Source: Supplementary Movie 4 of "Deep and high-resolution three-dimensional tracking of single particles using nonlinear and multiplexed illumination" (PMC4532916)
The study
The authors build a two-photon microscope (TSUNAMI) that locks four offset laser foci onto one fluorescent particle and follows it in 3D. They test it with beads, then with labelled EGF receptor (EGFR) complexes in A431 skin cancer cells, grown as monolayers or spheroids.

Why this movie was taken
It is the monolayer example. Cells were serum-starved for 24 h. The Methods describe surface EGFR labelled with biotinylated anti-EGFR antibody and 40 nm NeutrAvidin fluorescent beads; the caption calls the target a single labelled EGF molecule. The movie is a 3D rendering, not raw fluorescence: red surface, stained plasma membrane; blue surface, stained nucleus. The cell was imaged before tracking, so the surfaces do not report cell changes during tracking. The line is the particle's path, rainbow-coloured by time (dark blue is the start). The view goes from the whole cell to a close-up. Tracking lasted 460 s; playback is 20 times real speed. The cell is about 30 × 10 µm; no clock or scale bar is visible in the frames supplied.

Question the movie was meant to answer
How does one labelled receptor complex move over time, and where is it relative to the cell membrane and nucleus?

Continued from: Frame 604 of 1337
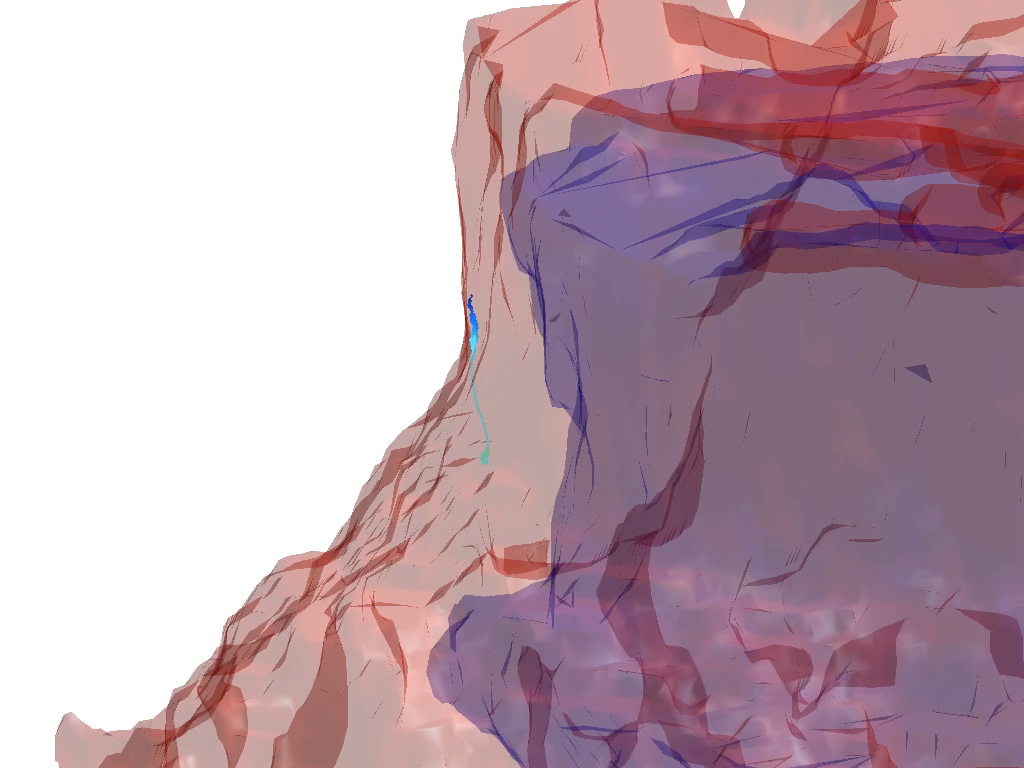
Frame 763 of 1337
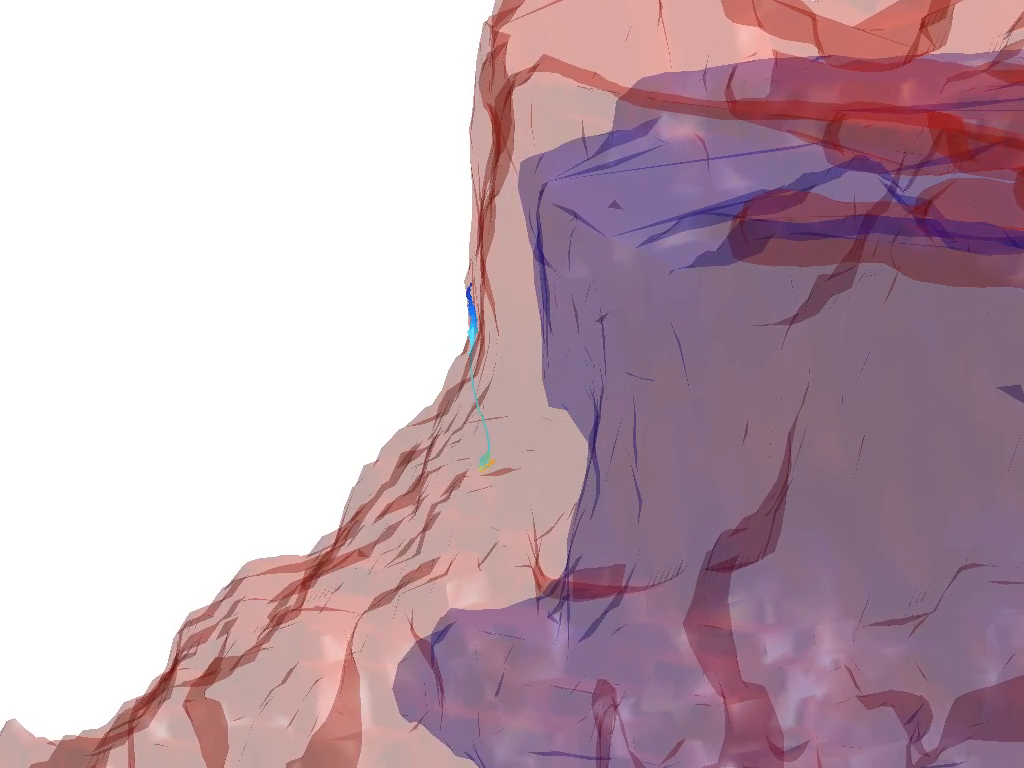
The EGFR complex stays confined where its run ended, as a tethered or caged endosome would. Its path gathers into a small knot much shorter than the run. Late in the interval it edges down and then slightly toward the nucleus, by no more than about a tenth of the run's length, so this is local wandering rather than renewed transport. An endosome without engaged motors, caught in actin or docked to another organelle, could behave this way. So could a receptor trapped in a patch of membrane on the cell's near or far face, so confinement alone does not prove uptake.

The fixed map turns and enlarges a little, which makes the gap to the nucleus look wider. From this angle the start of the path lies right on the cell outline, while its end still projects well inside. That strengthens a membrane origin and remains compatible with inward transport, though the depth of the end point is unresolved.

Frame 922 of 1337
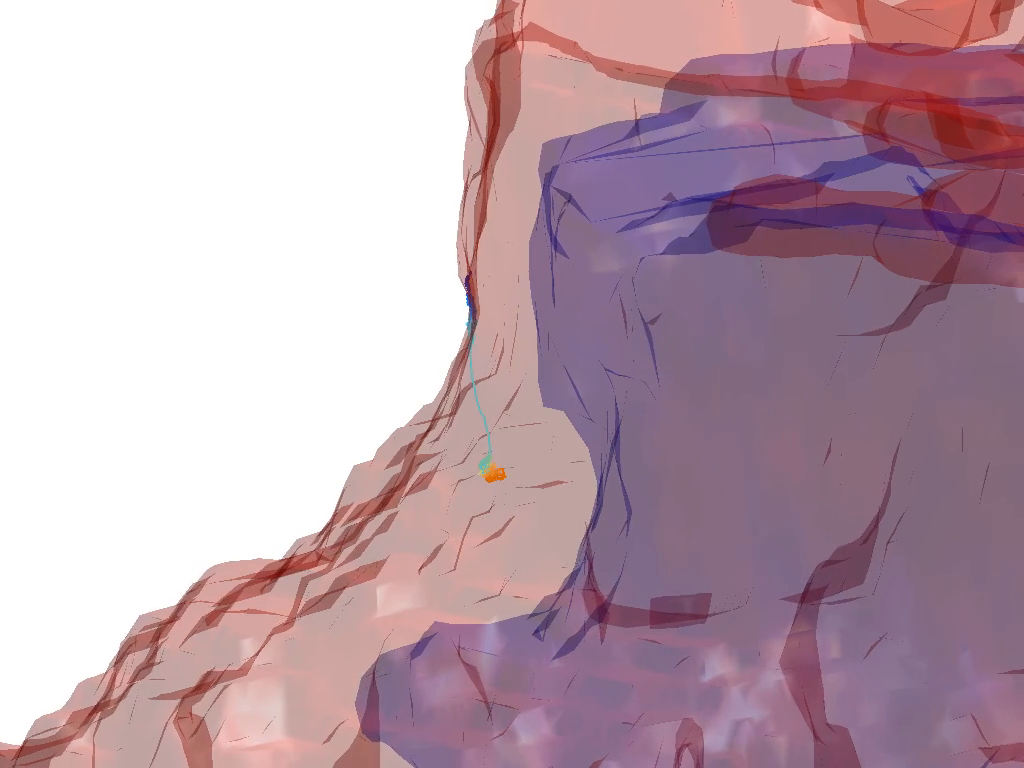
The EGFR complex remains caged near the end of its run, but it gradually moves out of the first knot into a second, larger domain beside it. It drifts on from the side it had reached, then advances in two small steps, mostly toward the cell base and partly toward the nucleus, one about halfway through the interval and one about four-fifths through. By the end the second domain is centred about a fifth of the run's length from the first. Between steps it keeps revisiting the same ground, so the track thickens into a compact cluster, probably about 0.2 µm across. No second fast run occurs.

An endosome loosely held in the actin meshwork or among other organelles, or briefly re-engaged by a motor, would probably move like this. A membrane receptor hopping between neighbouring cytoskeletal compartments could do the same. Localisation error, about 35 nm for a moving bead on this microscope (PMC6695621), may account for some of the cluster's width, and slow cell drift could mimic the shift.

The fixed map turns a little more, and the path still starts at the cell outline and ends well inside it. This agrees with uptake from the membrane, but does not settle the complex's depth or show that it is heading into the nucleus.

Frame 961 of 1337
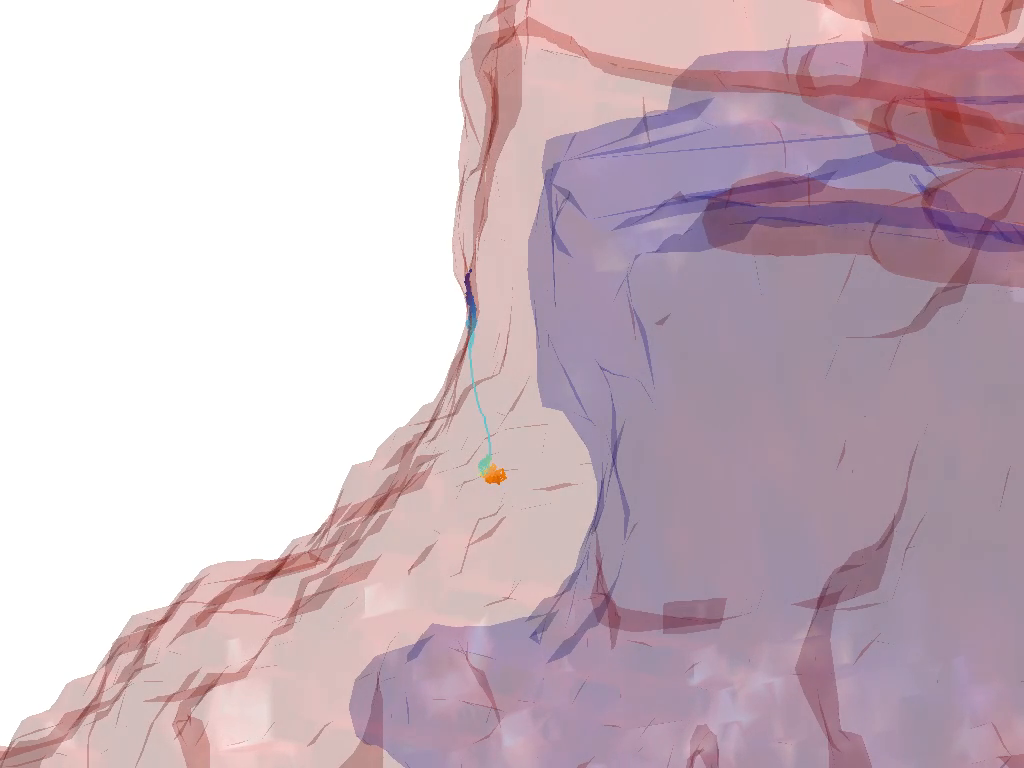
The EGFR complex stays confined in the second small domain, with no new step or run. Its latest positions fall back within the same compact cluster, which fills in very slightly without moving toward the nucleus. This persistence makes a brief stop between two motor-driven runs less likely, and fits an endosome tethered or caged in the cytoplasm. A receptor held in a membrane patch on the cell's near or far face would still look the same.

Late in the interval, the membrane and nuclear surfaces turn paler together because the rendering becomes more transparent, so this is not loss of membrane or a nuclear change. The clearer view exposes the earliest part of the path as a narrow streak following the membrane contour at the cell edge. That supports slow movement in or just under the plasma membrane before the run, but the moment of uptake and the final depth remain unseen.

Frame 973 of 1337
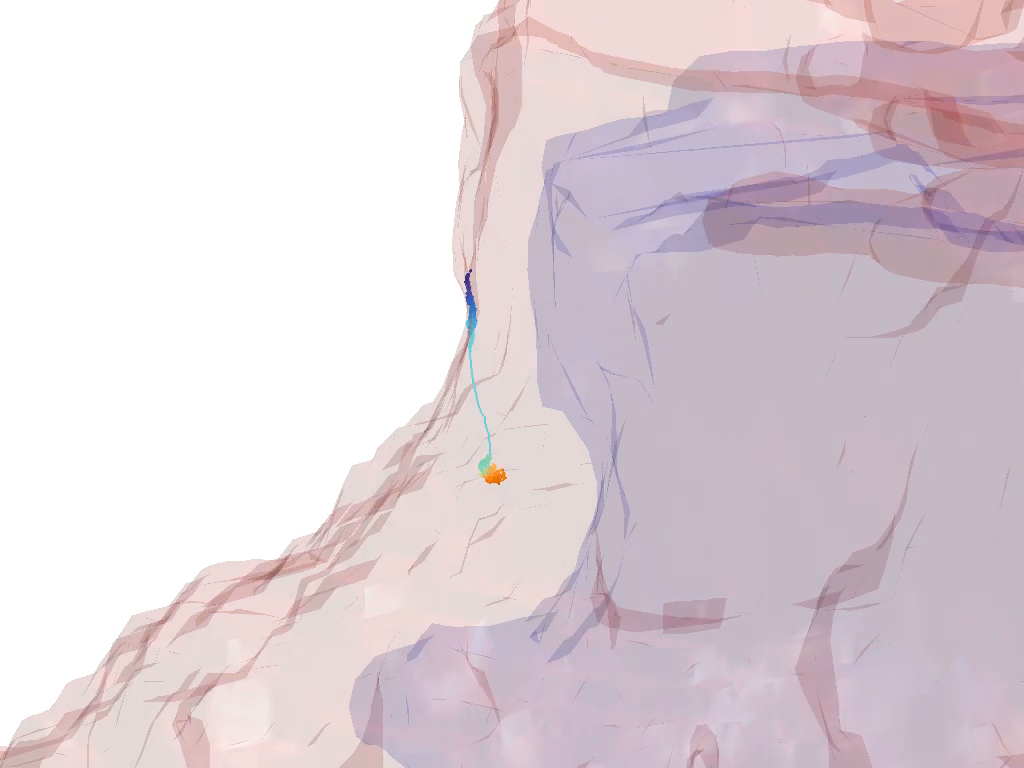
The EGFR complex adds no new position, so its recorded path probably ends in the second small domain, outside the nuclear outline, and this interval says nothing more about how long it stays caged. The membrane and nuclear surfaces only continue to fade together as the rendering becomes more transparent.

With less membrane over it, the path shows its order in time more clearly. The early streak along the cell edge is dense and passes from earliest to later positions down the flank, so the complex crept mostly one way rather than repeatedly exploring the whole stretch. Slow membrane or cortical flow, or a pit or young endosome drifting with the actin cortex, could probably do this; slow cell movement could mimic it. The run is thin and spans little of the time code, as expected of brief motor-driven transport. The end cluster is again dense, consistent with long tethering. This strengthens the slow, fast, confined sequence, but the moment of uptake and the final depth remain unresolved.

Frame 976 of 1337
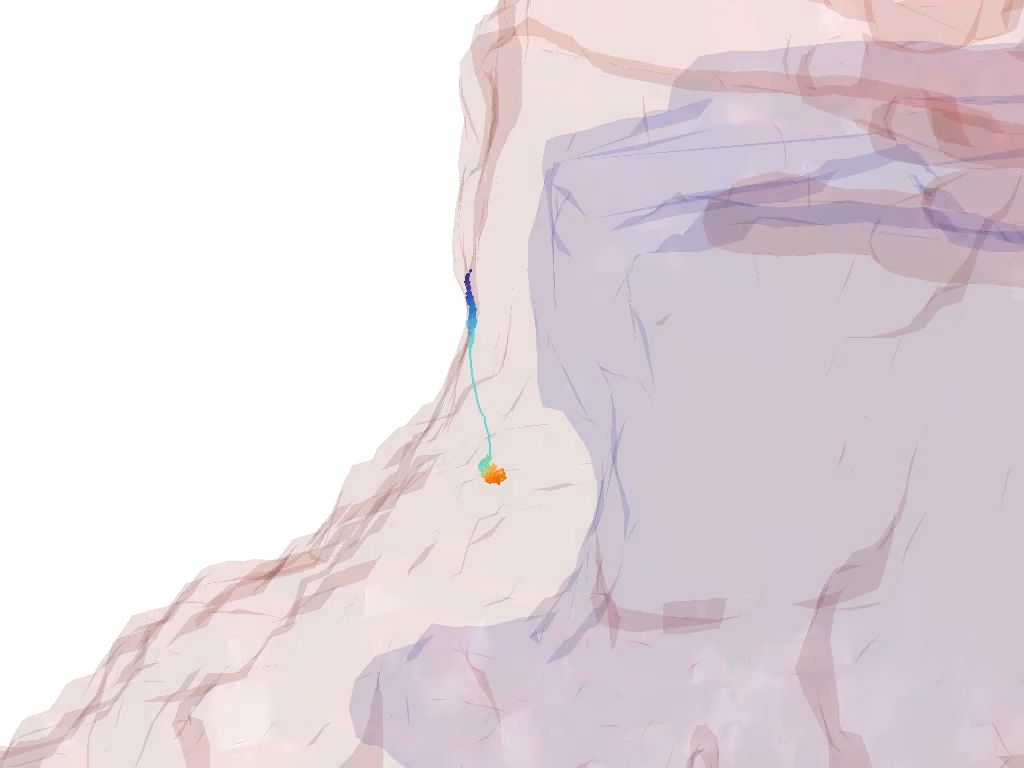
The EGFR complex shows no visible change. Its end cluster neither grows nor shifts, no new run begins, and the membrane and nuclear surfaces fade slightly further together because the rendering is becoming more transparent, with their outlines fixed.

Only a second or two of real time would pass here even if tracking were still running, too little to add to the case for tethering, and the path is probably complete and simply on display while the surfaces fade. The better evidence for caging is how densely the complex filled that site earlier.

The end point remains in the gap between the outer edge and the nucleus, clear of the nuclear outline in this projection, so nothing here suggests nuclear entry. An endosome tethered in the cytoplasm is still the likelier reading, but its depth, and so its uptake, is unproven.

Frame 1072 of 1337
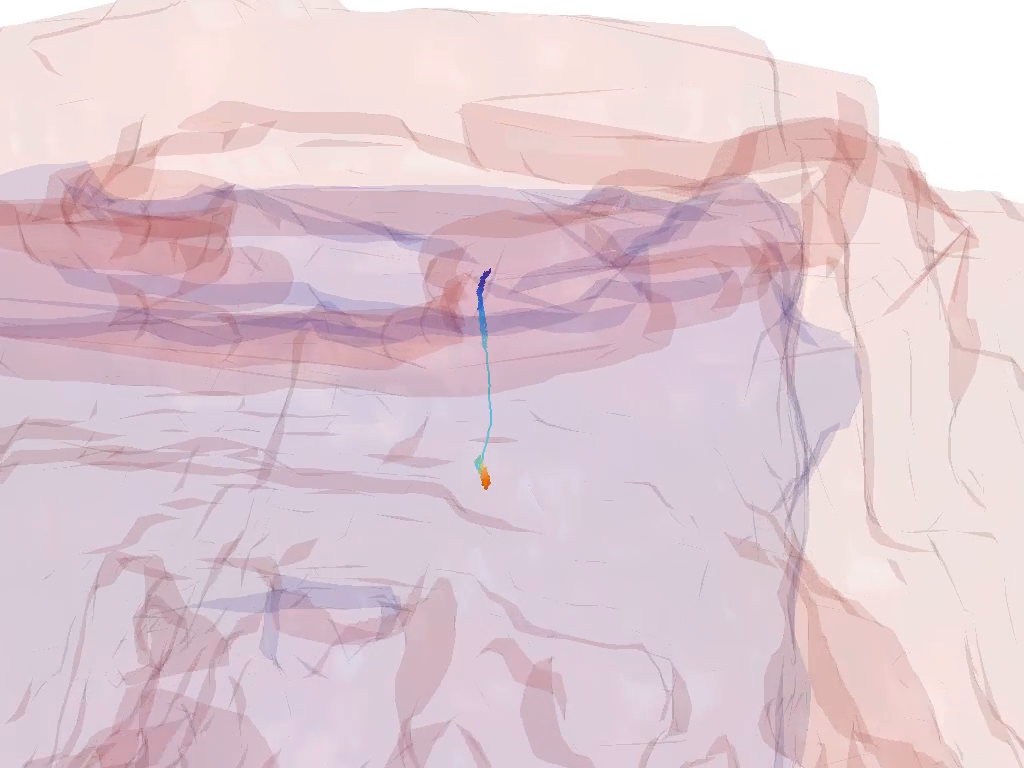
The EGFR complex makes no new run. Its path keeps its form while the fixed map turns by roughly a quarter, so the path now crosses the nuclear outline by projection, which is not nuclear entry.

The new angle helps with the depth I had left open. The run and end cluster lie near the middle of the nucleus's breadth, well away from the cell's sides. Earlier they projected between the outer edge and the nucleus. The two views together make a receptor trapped on the near or far face unlikely, and favour an endosome in the perinuclear cytoplasm, though a recess in the flank membrane could still reach the complex.

The run looks nearly straight from this side too, as expected along a microtubule. The end cluster is narrow sideways along the flank but was broad toward the nucleus, which fits poorly with spreading over a flank membrane patch. Its slight extra height could be a small late drift, viewing angle or axial error. The moment of uptake remains unseen.

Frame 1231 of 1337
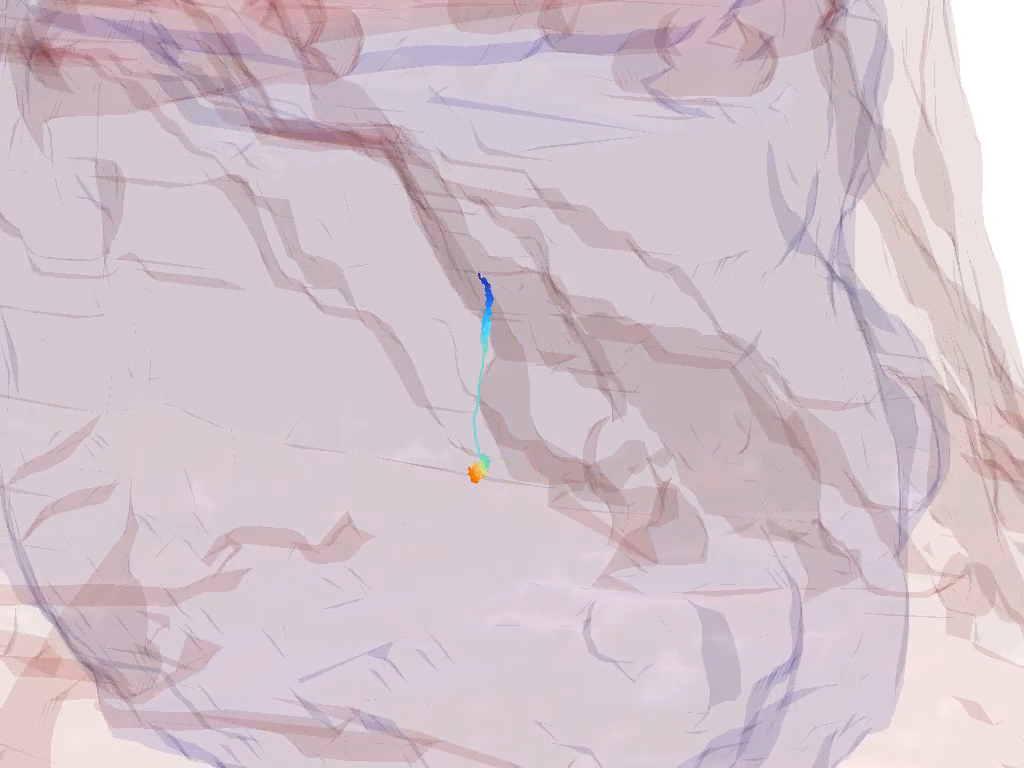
The EGFR complex makes no new movement. Its finished path keeps its form while the fixed map turns, and the changing angles now place it better within the cell.

When the steep flank comes edge-on, the slow early streak lies right on the cell outline, so that stage was at or just beneath the plasma membrane, within mapping error. The fast run then leaves the surface. The membrane flares outward into the skirt while the path continues down and slightly inward, ending under the skirt in cytoplasm facing an indentation in the nucleus. A clear gap separates the end cluster from the nucleus in this view, which argues against nuclear entry; the later overlap is only projection.

This sequence best fits uptake at the membrane, brief motor transport along a microtubule, then tethering near the nucleus. A deep membrane fold cannot be fully excluded, and neither the uptake itself nor the motor and endosome is labelled, so these remain inferences.

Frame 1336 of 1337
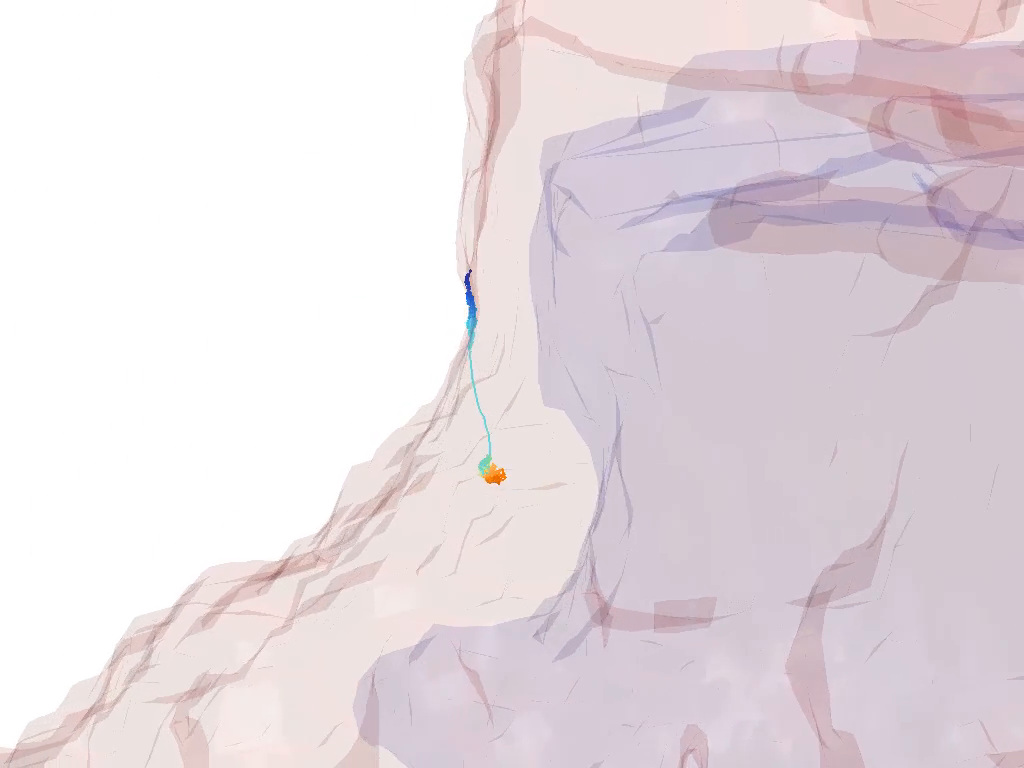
The EGFR complex makes no new movement; its finished path is simply seen once more with the steep flank turned edge-on. The early streak lies along the cell outline, the run leaves the membrane where the flank flares into the skirt, and both end domains sit in the wedge of cytoplasm facing the nuclear dent.

This view refines the direction of transport. The run continues almost in line with the streak, mainly toward the cell base, while the membrane falls away from it. The nuclear edge recedes there too, so the complex ends no closer to the nucleus than it began, and its tethering site is set by something other than contact with the nucleus. Seen nearly side-on, the run is about one and a half times the streak's length.

Probably, then, EGFR crept in or under the membrane, was internalised, rode briefly along a microtubule and was caged in the cytoplasm. Nuclear entry is not supported. The uptake step, motor and endosome remain inferred, and the pre-recorded map could be slightly misaligned.

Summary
EGFR in the plasma membrane can diffuse, be trapped, or be internalised and carried by motors. Here one labelled complex passed through three states in a cell whose membrane and nucleus are a fixed map recorded before tracking. The path grows from about frame 300 to frame 950; spreading the 460 s of tracking over this gives about 0.7 s per frame.

By frame 445 (about 105 s) the complex had crept slowly down the cell's steep flank, at or just under the membrane. At about 145–150 s (frames 505–514) it made one thin, nearly straight run toward the cell base, most of it in about 2 s, leaving the surface where the flank flares outward. It then stayed confined until tracking ended. From about 315 s (frame 745) it moved gradually out of its first knot into a larger neighbouring domain, with small steps near 375 and 415 s. Frames after about 950 only re-display the path.

Uptake, brief motor-driven transport and tethering in the cytoplasm is the likeliest sequence, but is inferred.

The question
The movie answers this partly. How the complex moved is clear: slow creep (frame 445), one directed run (frames 505–514, seen by frame 604), then confinement (frames 763–950). Where it was is fairly clear. It began along the membrane and ended inside the cell outline, in cytoplasm facing a nuclear indentation and outside the nucleus (frames 973 and 1336). The rotated view at frame 1072 makes a position on the near or far cell face unlikely. It ended no closer to the nucleus than it began. The movie does not show uptake itself, any endosome or motor, or whether the map still fitted the cell during tracking. It is also one complex in one cell.

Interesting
1. The complex crept mostly one way along the flank before its run, roughly half a micrometre in nearly two and a half minutes. This could be cortical actin flow carrying a trapped receptor or pit, or drift of the whole cell. The direction is fairly sure, the cause is not. Track a membrane-bound reference bead alongside it, label clathrin and actin, and inhibit actin dynamics.

2. The run headed toward the cell base rather than the nucleus. If the cell's 30 µm length sets the scale, it covered roughly 1 µm, its main part averaging about 0.4 µm/s. That is slower than the mean of dynein–dynactin in HeLa cells, about 1.2 µm/s (PMC13016606), and faster than paired myosin VI in vitro, about 0.13 µm/s (PMC4377546), although adaptor binding can speed myosin VI two- to threefold (PMC8908270). A microtubule motor is therefore likelier, but an actin motor is not excluded. The direction is fairly sure, the speed rough. Compare nocodazole, dynein inhibition and myosin VI knockdown, with microtubules labelled.

3. The complex occupied two adjacent domains after the run, centred about a fifth of the run's length apart. The second was narrow along the flank but broad in the direction of the nucleus. This could be hopping between actin cages, re-tethering of an endosome, or drift. Confidence is low to moderate. Co-track Rab5 and actin, and test whether latrunculin merges the domains.

